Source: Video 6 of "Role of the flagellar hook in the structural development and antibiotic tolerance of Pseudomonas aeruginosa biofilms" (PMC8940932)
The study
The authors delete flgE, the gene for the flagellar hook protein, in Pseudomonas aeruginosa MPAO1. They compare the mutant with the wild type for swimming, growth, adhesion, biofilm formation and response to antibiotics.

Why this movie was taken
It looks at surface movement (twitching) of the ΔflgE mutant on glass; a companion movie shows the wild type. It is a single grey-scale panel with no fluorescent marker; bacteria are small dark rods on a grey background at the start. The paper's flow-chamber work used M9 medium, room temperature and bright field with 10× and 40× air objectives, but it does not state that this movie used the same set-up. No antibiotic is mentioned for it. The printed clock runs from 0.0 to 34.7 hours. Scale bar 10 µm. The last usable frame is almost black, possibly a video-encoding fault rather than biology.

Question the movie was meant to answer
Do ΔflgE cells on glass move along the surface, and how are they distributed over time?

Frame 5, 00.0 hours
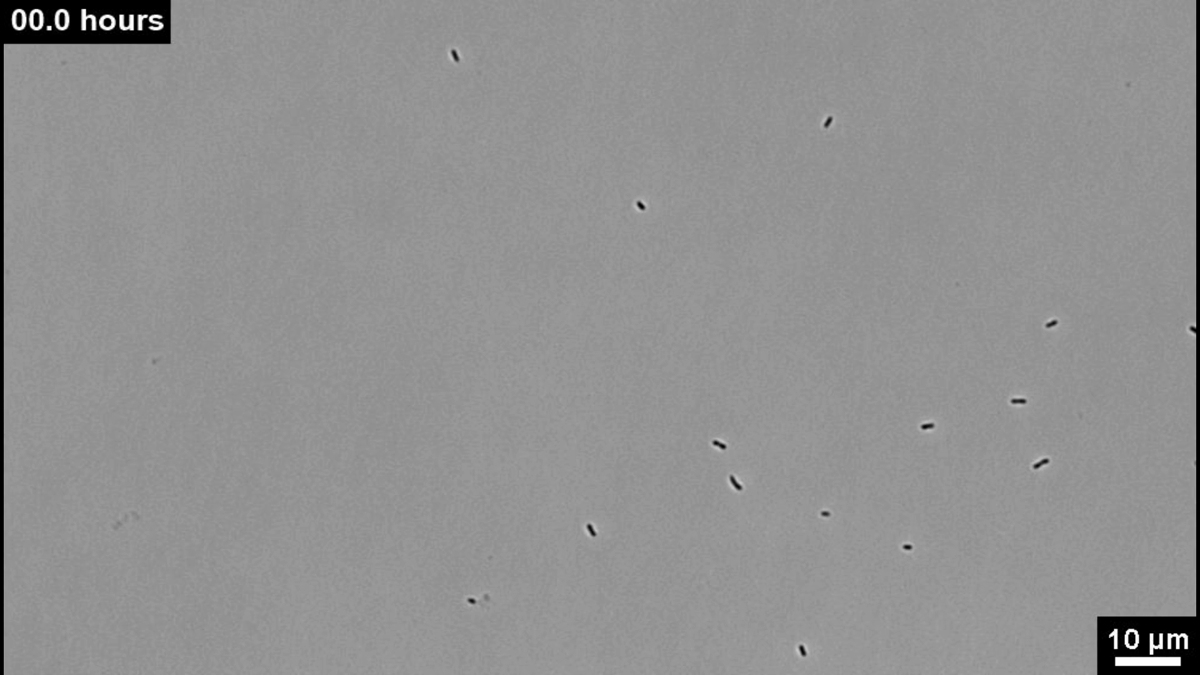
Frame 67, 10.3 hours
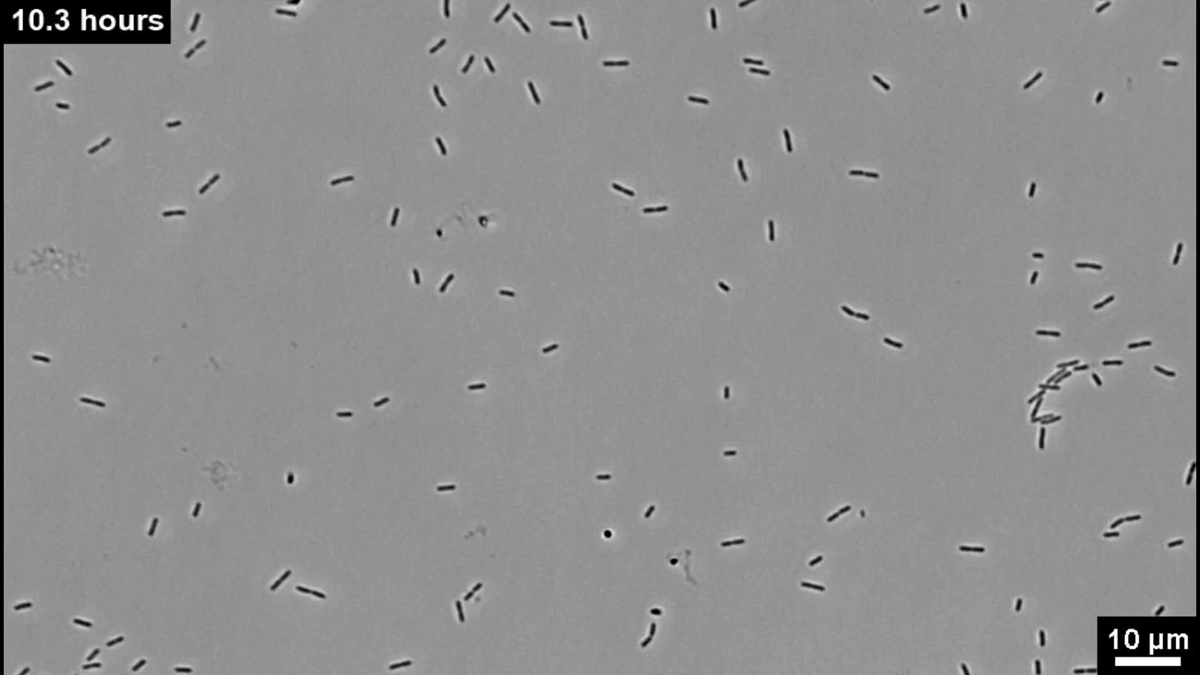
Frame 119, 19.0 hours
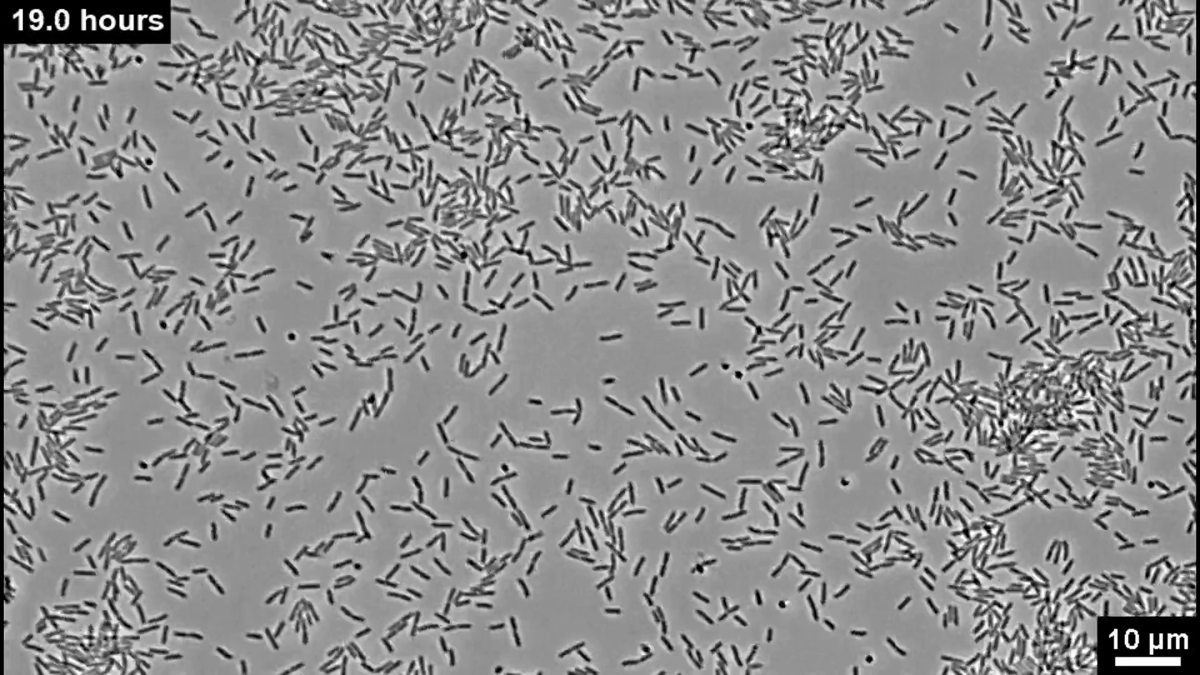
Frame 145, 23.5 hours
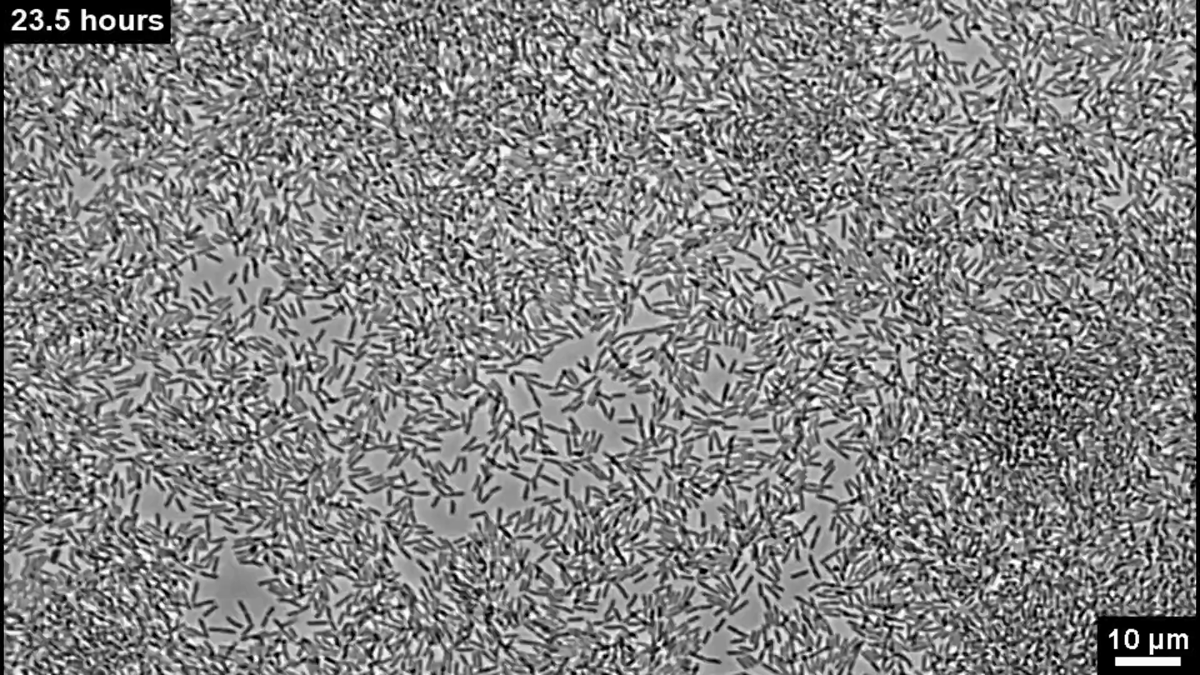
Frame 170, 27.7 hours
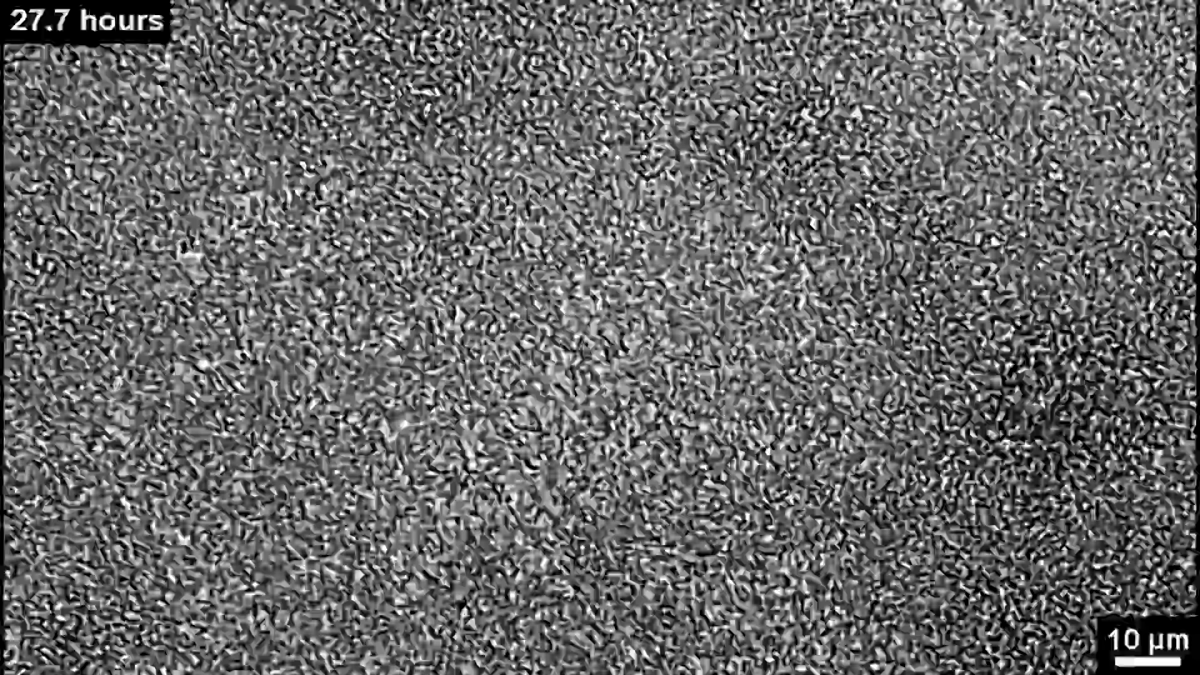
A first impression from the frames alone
Daughters line up in a narrow column for hours before the raft forms. Frames: three founders start loosely in this strip. From about 2.8 to 6.8 h their descendants sit almost one above another in a column roughly 25 µm long and only a few µm wide, many with their long axis along it. At 8.8 h the curved raft forms in the middle of this column. The notes treat the raft as a local retention event and do not mention the earlier alignment. Known: P. aeruginosa can leave Psl on glass, which biases later surface visits, and twitching runs along the cell axis. Inference: cells may shuttle along a deposited trail or a surface scratch, so the raft would grow on a path used earlier. Division along the axis or chance among so few cells could also produce a line.

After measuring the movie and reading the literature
Cell column came mostly from three founders
A line of bacteria seen before a clump forms began with three founder cells that already lay nearly in a row and then tightened along that line, but no cells were seen shuttling between its upper spots and its cause is untested.

The first reader's column is real as a picture. At frames 22-40, three to six cells lie over about 21 µm with a sideways standard deviation of 0.5-1.2 µm. What makes the line is less clear, and some of my own tests went against the simple answer.

The simple answer is that the line was there from the start. The three founders already lay in a band 2.4 µm wide at frame 7, 4.4 µm in the first image. Spot C then kept a rod through about five divisions while other daughters left. Spot A lasted until about frame 38. Spot B wandered, a daughter returned, and its descendants built the raft.

That is not the whole story. Rods simulated from the same founders gave wider columns: none of 498 and 500 random-step runs was as narrow. When leavers were removed and founders held at their frame-7 places, still none was; with slowly drifting stayers 1-19% were. The three spots drew into line, mainly because B shifted by about 1.4 µm. Cells round the spots were spread 1.95 µm along the column and 0.89 µm across, at all three spots, p 0.001-0.019 with time-blocked rotations. The strip was chosen because it looked aligned, so these p values are too small. Such spread along one axis is ordinary at single wild-type spots, probably because daughters lie end to end; only the shared direction is unusual. A search of the whole field finds the column no more crowded than two null models.

Shuttling along a track was not seen between A and B: no cell centre in 34 of 34 frames, but only 1.4 were expected from nearby density, so this is weak. One C daughter did move up to B at frame 36. Long steps had no preferred direction, 11 of 27 along the column. Re-use of vacated spots was not significant. No scratch shows, and cells outside the strip lean the other way, which argues against flow.

So the image finding is partly confirmed, and the trail or scratch reading cannot be decided from one unstained column. Chance layout with kept spots and end-to-end daughters is my best guess at 60%; a trail 20%. The source paper does not report the column. One daughter staying while another leaves is already known (PMC6215810).

A strain difference in founder retention that I first noted depends on the tolerance used, and my earlier count for it was wrong.

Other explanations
1. Local trail or sticky track (Psl) along the column. FOR: axial spread at 3 of 3 spots; tightening; one C daughter moves up to B at frame 36; a B daughter returns at frame 14. AGAINST: no transfer seen between A and B; 11 of 27 linked steps >2 µm along, 16 across (p=0.44); re-use of vacated spots not significant (19.5% v 4.8%, p=0.17); axial bias falls to -0.01 to 0.19 at frames 47-58; pslA/pslB lower in 24 h mutant biofilms, Fig. 8, different stage. The empty gap is weak evidence: flank density predicts only 1.4 cell-frames, P(0)=0.24. Needs Psl staining or a psl mutant: cannot be run. 20%.
2. Transparent scratch or ridge. AGAINST: no line in the median image; one without contrast cannot be excluded. 10%.
3. Flow. AGAINST: cells outside the strip lean the other way (S -0.195, n=290 cell-frames); flow direction for this movie is not given. 5%.
4. Drift, repeated frames or other artefact. AGAINST: vertical offsets up to 3 px, horizontal zero. 1%. Remaining 4% unknown.

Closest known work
Nearest: PMC6215810 (opened): scores P. aeruginosa divisions on several surfaces including glass as both stay, one stays, both leave, and maps surface visits. Same: one-stays/one-leaves. Differs: no flgE mutant in the passages read, no lines of cells. Left as new: only the axial spread shared by three neighbouring spots, n=1 column. 
PMC7042694 (opened): PAO1/PA14 family trees with one-legged divisions; daughters detach. 
PMC10259483 (opened): static and exploring cells, matrix trails on stiff gels. 
PMC9075953 (opened): cites Psl trails and spreader/striker division. 
PMC4109411 (Psl trails): not in the open collection, known only through citations.

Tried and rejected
My first account, that the column is simply the founders' layout, was narrowed after checks. Not seen: visible scratch, large drift, A-B shuttling, flow alignment along the column. Strain difference in founder retention dropped as a finding: my earlier hand count of 15/29 was wrong. Computed counts at 95% occupancy are 6/21 v 1/7, 11/21 v 1/8 and 13/23 v 1/9 growing founders at 1.5, 2 and 2.5 µm, Fisher p 0.64, 0.093, 0.044: depends on tolerance, one movie each. No full lineage tree made.

